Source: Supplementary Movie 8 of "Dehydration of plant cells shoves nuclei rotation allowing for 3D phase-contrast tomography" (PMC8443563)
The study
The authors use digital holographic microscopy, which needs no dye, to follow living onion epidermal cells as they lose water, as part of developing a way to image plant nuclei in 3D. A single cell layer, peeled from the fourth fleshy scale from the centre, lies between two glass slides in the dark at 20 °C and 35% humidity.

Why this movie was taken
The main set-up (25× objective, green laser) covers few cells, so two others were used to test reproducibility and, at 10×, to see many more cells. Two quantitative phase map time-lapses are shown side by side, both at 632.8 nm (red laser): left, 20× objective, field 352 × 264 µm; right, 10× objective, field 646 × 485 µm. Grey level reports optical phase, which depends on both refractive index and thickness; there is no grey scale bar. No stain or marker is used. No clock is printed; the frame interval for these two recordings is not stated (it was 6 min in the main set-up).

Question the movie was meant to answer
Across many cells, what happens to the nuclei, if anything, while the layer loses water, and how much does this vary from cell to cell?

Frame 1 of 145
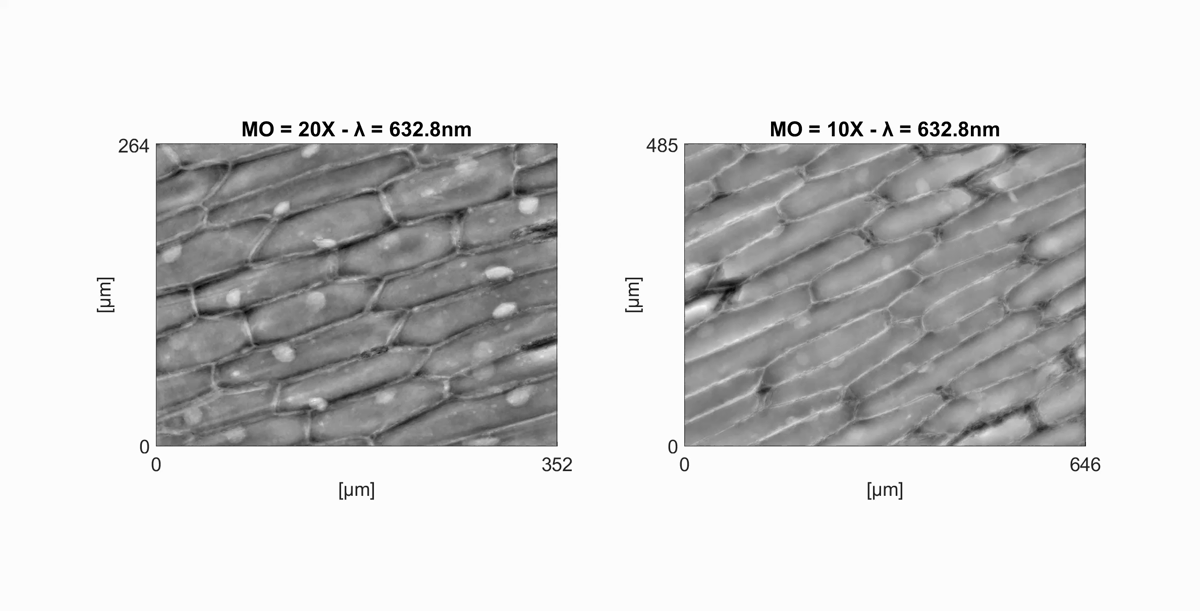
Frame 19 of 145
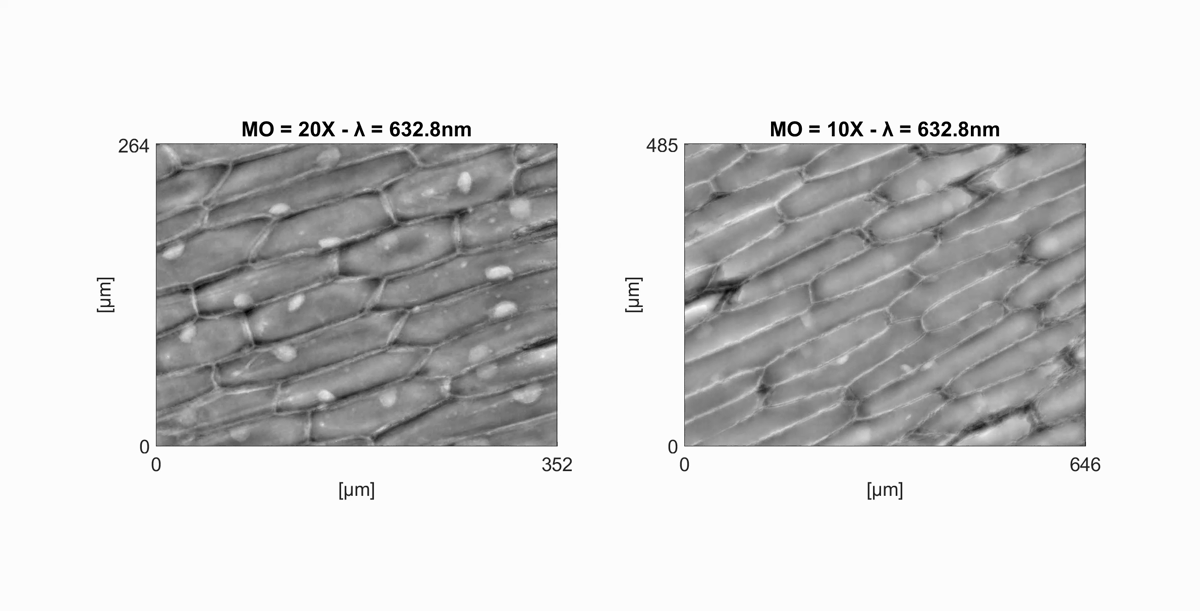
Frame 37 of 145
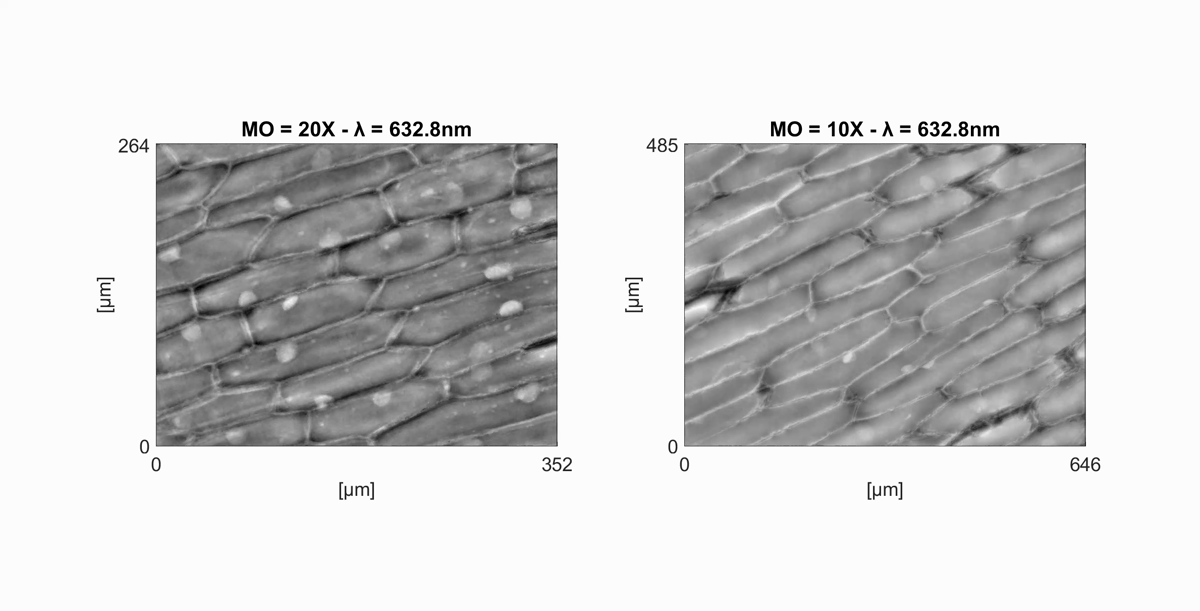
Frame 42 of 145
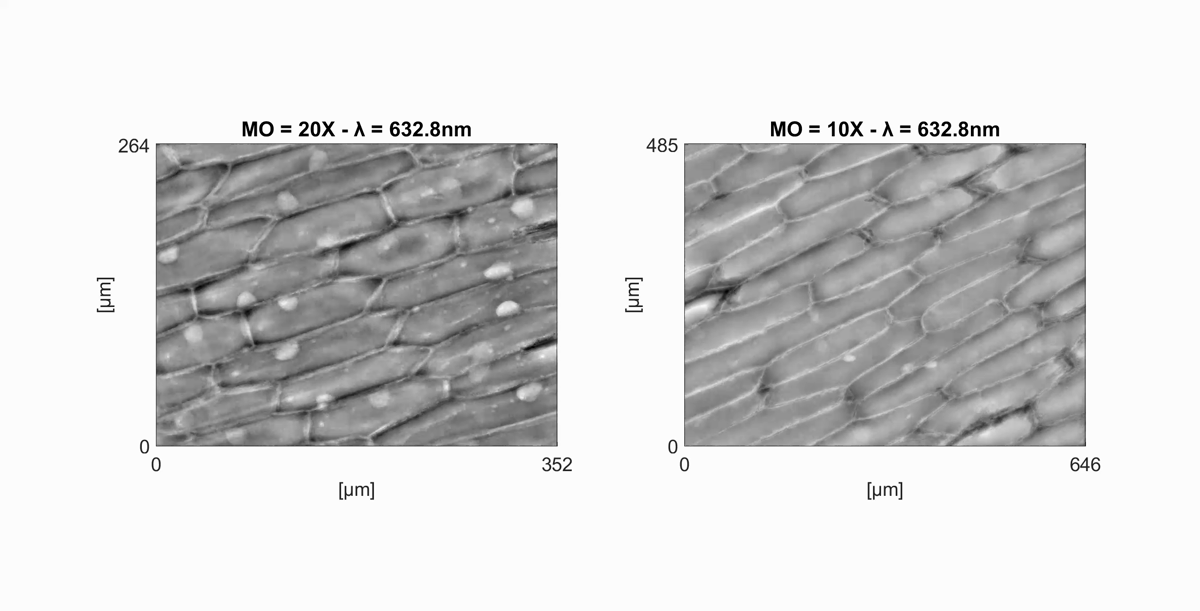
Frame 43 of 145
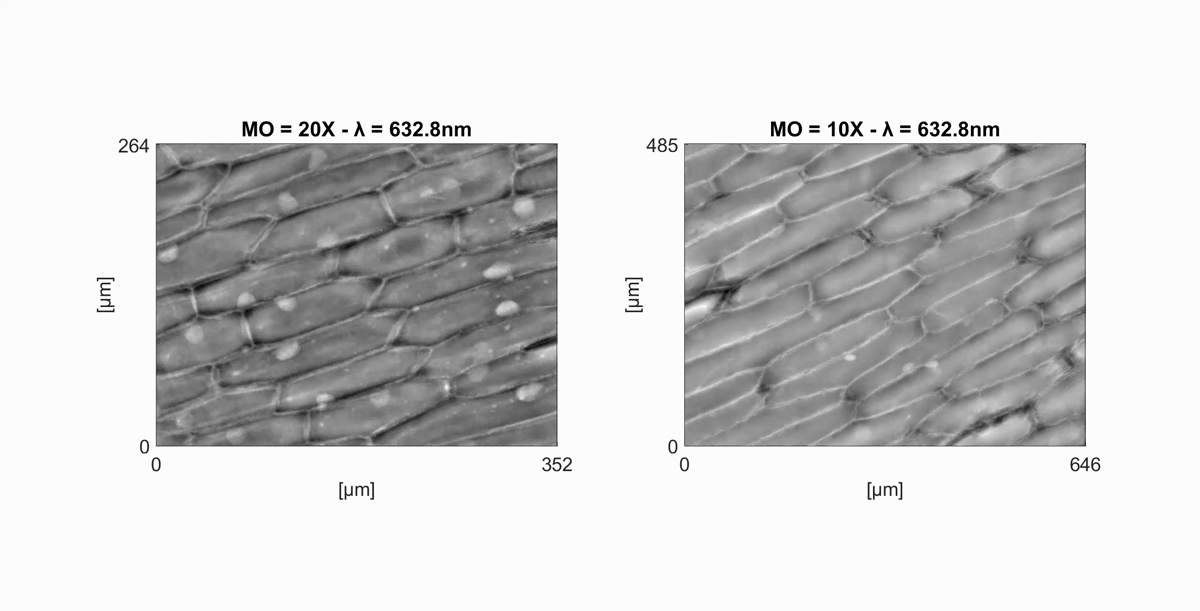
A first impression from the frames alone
Nuclei in intact, non-plasmolysed cells seem to roll spontaneously between face-on and edge-on, which could supply multi-angle views for dye-free 3D imaging. Seen: individual nuclei alternate reversibly between a faint broad disc and a compact, high-phase oval while the walls stay fixed and neighbours do something different. My earlier notes found projected area and phase contrast trading off, with a roughly constant product in most nuclei. Inference: a body of nearly fixed dry content is turning, so one nucleus presents many projections to a stationary microscope. Turgor loss has been proposed elsewhere as a cause of nuclear rotation in drying plant cells. Here, active streaming is not excluded because there is no hydrated control.

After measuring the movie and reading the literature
Nuclei roll inside drying onion cells
In a drying onion skin, several flattened nuclei turn slowly and independently inside cells whose walls stay still, so one fixed microscope sees them from many angles; this is real, but it is the headline result of the source paper.

Onion epidermal nuclei are flattened. Seen flat, they look broad and faint in a phase image; on edge, narrow and bright, because light crosses more nuclear material. The first reader saw nuclei switch between these looks while walls stayed put and proposed that they roll, giving a fixed microscope many views.

What speaks against the stronger form comes first. The inverse relation between area and contrast is clear in 4 of 12 tracked nuclei, with a fifth looser, so 'most' is too strong. A strict test for one rigid ellipsoid passes in only 5 of 12, and a lenient version that all 12 pass has moderate power. The mid-layer nucleus loses integrated phase late in the movie, perhaps because the background beside it darkens. No 3D reconstruction could be made from these rescaled frames.

The basic event is nevertheless real. Panel drift is about 0.6 pixel, and I corrected the changing display gain. In the left nucleus contrast changes twofold and area inversely (log slope -1.07), the product varies by 13%, and the change reverses three times. Mask jitter gives much flatter slopes. Three other nuclei trade area for contrast alike. The mid-layer nucleus goes from faint disc to bright oval near frame 88 and back by 128. Two neighbours barely change in contrast, which argues against focus or scaling. Rolling is the best reading for these clear nuclei, about 85%; some reshaping may add to it.

This is the source paper's main claim. The title and abstract report it; Fig. 1 draws it; Fig. 3 plots area and orientation; Fig. 4 converts minor axis to angle; Figs 5 and 6 show the resulting tomograms. The text says about 65% of nuclei in the figure paired with this movie are usable and argues against deformation. That figure, S4, could not be displayed. Movies 4, 5 and 7 repeat the behaviour.

Cause remains untested. The authors invoke turgor loss, internal flow and a relaxing cytoskeleton. In this recording rolling is present from the start and does not accelerate, and in Fig. 3 large area changes come while the drying index is still low. Actin-driven motion could look the same, and no hydrated or inhibitor control is listed. My added measurements mostly confirm, and partly limit, a published result.

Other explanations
1. Reshaping at fixed dry content: about 15% as the main cause, and quite possible as an addition. For: conserves integrated phase too; strict axis test fails in 7 of 12; tailed outlines. Against: reversals, in-plane turns, percentile axis test. Needs 3D data.
2. Focus change or display scaling, about 3%. For: gain varies; nuclei may move in z. Against: E and F stable in the same frames; persists after normalisation.
3. Segmentation error at walls. Explains failed or doubtful tracks (D, I, early L) and may cause some strict-test failures (inference). It does not explain A or D in plain crops.
4. For the cause, active actin-myosin streaming versus turgor loss. For streaming: motion present from the start and not accelerating here; in the paper, area changes are large in the first 400 min while the contrast index is low. For turgor loss: Fig. 1a draws a turgid phase before nuclei start rolling, though I saw no nuclear data for it. No inhibitor or hydrated control: undecided.

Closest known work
PMC8443563 (source, opened): the same movie, reading and use in dye-free tomography; it additionally asserts dehydration as cause. What is left as new here is only an integrated-phase and axis check on 12 nuclei. PMC3982112 (opened by keyword): review of plant nuclear movement with actin and microtubule roles; passages returned concern translation and positioning, not rolling. PMC5323858 (abstract only): tomography of whole cells rotated by dielectrophoresis. PMC6679011 (abstract only): nucleolus by diffraction tomography, no natural rolling.

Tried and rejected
Laplacian contrast as a drying clock: raw index flat within about 5%, but 20x index rises to 1.17 after normalisation; grey levels are rescaled, so no drying-rolling link could be tested. Strict rigid-ellipsoid test: 7 of 12 fail. Fixed-region integral and threshold area for D: not conserved, and the area (166-327 px) does not isolate the nucleus. Automatic track of D failed. Disc integral failed for B and J. No phase unit or frame interval, so no dry mass or angular speed.

